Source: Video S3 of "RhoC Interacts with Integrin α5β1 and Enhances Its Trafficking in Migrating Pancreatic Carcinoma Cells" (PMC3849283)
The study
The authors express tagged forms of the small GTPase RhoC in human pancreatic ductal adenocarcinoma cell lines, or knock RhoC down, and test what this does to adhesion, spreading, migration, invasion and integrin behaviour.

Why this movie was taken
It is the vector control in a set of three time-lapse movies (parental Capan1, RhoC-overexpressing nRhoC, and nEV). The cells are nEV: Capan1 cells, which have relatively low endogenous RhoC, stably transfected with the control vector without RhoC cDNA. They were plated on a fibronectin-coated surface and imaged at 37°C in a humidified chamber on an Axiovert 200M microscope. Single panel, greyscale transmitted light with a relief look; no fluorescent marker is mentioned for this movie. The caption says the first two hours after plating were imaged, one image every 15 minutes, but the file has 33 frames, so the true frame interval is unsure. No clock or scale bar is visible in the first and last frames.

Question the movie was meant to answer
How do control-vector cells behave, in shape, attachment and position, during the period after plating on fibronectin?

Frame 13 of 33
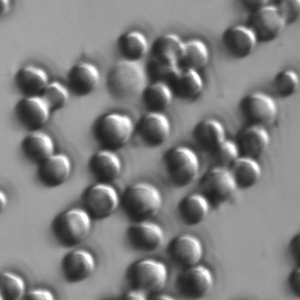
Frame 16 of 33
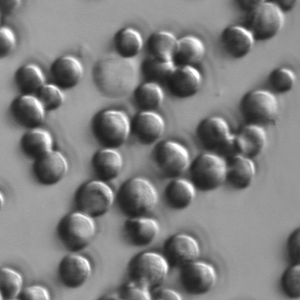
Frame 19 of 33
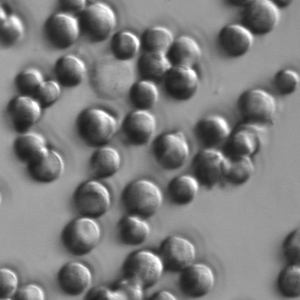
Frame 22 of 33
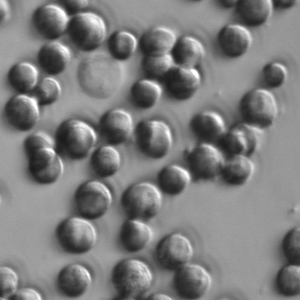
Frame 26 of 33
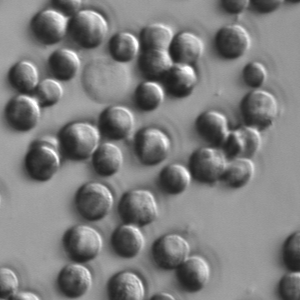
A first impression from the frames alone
A crescent-shaped cap stays on one cell for about fifteen frames, too long for an ordinary bleb. Seen: after roughening on its right flank (frame 10), this cell shows a round inner outline with a granular crescent around it from about frame 13. The crescent is most distinct through frame 22 and still traceable toward frame 28, and its position shifts somewhat around the cell. Notes 5-6 read it as a retracting bleb, but other blebs and projections in this field come and go within a few frames. Inference: it may be a stable polarised cap (a large bleb that stops retracting, or a cortex-poor domain beside a contracted body), a displaced nucleus, or a cell-in-cell structure in which the crescent is the outer cell's cytoplasm. A stable contractile polarity in a poorly attached cell could be an alternative to spreading.

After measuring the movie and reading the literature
Cell's lasting crescent is probably an off-centre nucleus
One rounded pancreatic cancer cell shows an inner body with a grainy crescent beside it for about 13 frames; its outline stays round and a few other cells look similar, so an off-centre nucleus is more likely than a bleb that stopped retracting, but no nuclear label was available to test this.

The tests that would decide this, a DNA or membrane label and a z-stack, do not exist for these movies. What follows is one cell in one movie.

In the control-vector movie, where cells stay round on fibronectin, a cell left of centre acquires a visible internal boundary: an inner body with a grainy crescent at its upper right and top. It is faint at frames 13-15, clear at 16-28 and gone at 29. A dark inner edge away from the optical highlight appears at about frame 15-17 and disappears at 29. The first reader's description is thus largely right.

The name "cap" is not supported. By eye the outline stays round, without shoulder or neck. The fitted radius is 19.0-19.5 px in frames 16-28, inside the 18.5-19.5 px of frames 5-10, although 0.5-1 px above frames 11-15 and 30-31. Along the highlight direction the bright band is about as thick as in frames 5-11, so part of the crescent is relief shading; at 45 degrees its steepest inner step does move inward in frames 16-21.

Image sharpness drops at frame 12 and then recovers, so the roughened flank of frames 7-10 cannot be followed continuously into the crescent. Focus is not a full explanation: frames 9-11 and 33 are equally sharp and show no crescent.

Inner outlines occur elsewhere. I picked by eye two neighbours in this movie, one with a nucleolus-like spot in frames 15-31, two cells in the parental movie, one of them arrowed in Figure 1B, and one weaker cell in the RhoC movie. These are examples, not a rate, and none was shown to match the target in full. Stained Capan1-derived cells in Figures 4 and 5 have large, often off-centre nuclei.

The best explanation is an off-centre nucleus with cytoplasm gathered to one side (about 65%). Against it, the target shows no clear nucleolus, its inner edge is rather flat in frames 18-20, and its disappearance coincides with surface projections. Early degeneration, a stable bleb, cell-in-cell and a purely optical effect remain possible. Published stable and leader blebs are large protrusions. Entosis is recorded in another pancreatic line, but no entry or vacuole is seen here.

The inner-circle fits and their control failed, and the population score did not single the cell out, so I give no size, rotation or frequency. The source does not discuss the feature in the passages read; Figure 1B displays a similar one.

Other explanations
(a) Stable bleb or polarised contractile cap, about 8%. For: roughened right flank at frames 7-10, lasting edge, grainy texture, loss when blebbing starts, radius up to 1 px larger during the event. Against: no bulge or neck by eye; the flank cannot be followed continuously through frames 11-12; the early bright band is relief highlight. Cortex and myosin untested.

(b) Cell-in-cell (entosis), about 6%. For: round body with a crescent; entosis occurs in another pancreatic line. Against: no entry, vacuole or second nucleus seen; radius within its earlier range. Not excludable without labels.

(c) Early degeneration, clearing or vacuole, about 13%. For: one swollen ghost cell in this movie, a neighbour disrupting at frame 30, projections on the target at 29, slight radius rise. Against: the crescent is grainy rather than clear, and the cell is still largely intact at frame 31.

(d) Pure relief or focus effect with no internal body, about 8%. For: highlight-axis band hardly changed; sharpness step at 11-12. Against: a separate edge at 100-130 deg lasts about 12 frames, and its end has no matching sharpness step in the frames sampled.

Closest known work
Nearest opened: PMC3849283 (source). Fig. 1B and Video S1 show a similar inner outline in a parental Capan1 cell, uninterpreted. What is left as new is only the longer description of one nEV cell.

PMC4328143 (opened in passages): stable-bleb zebrafish cells, non-motile on adhesive 2D substrates, pear-shaped with a large spherical front. The target has no such front.

PMC4522647 (opened in passages): leader blebs in confined melanoma cells, with a narrow neck, under agar. The target has no neck.

PMC12524069 (opened in passages): entosis in pancreatic BxPC3, total index 4.0%, identified by stain and dye. Capan1 not in the passages read.

PMC10907354 and PMC7563411 (search entries only): crescent-shaped outer nucleus and entotic vacuole as criteria; neither is seen here.

No paper specifically on off-centre nuclei in rounded suspended carcinoma cells was found in two searches. That nuclei show as smooth discs in relief-contrast imaging rests on established knowledge, not on an opened paper.

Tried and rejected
Circle fits to the inner edge of the target: unstable, not used. The same fit on the neighbour with the central spot mostly hit its lower bound, so the positive control failed and its disc is reported by eye. Population side-step score: too many overlaps to call the target typical or exceptional. Focus as sole cause: rejected, sharpness does not follow the crescent. Frame timing from Fig. 1B: labels unevenly spaced, only a range given. Repeated consecutive frames: none (frame differences 11-31 grey levels).

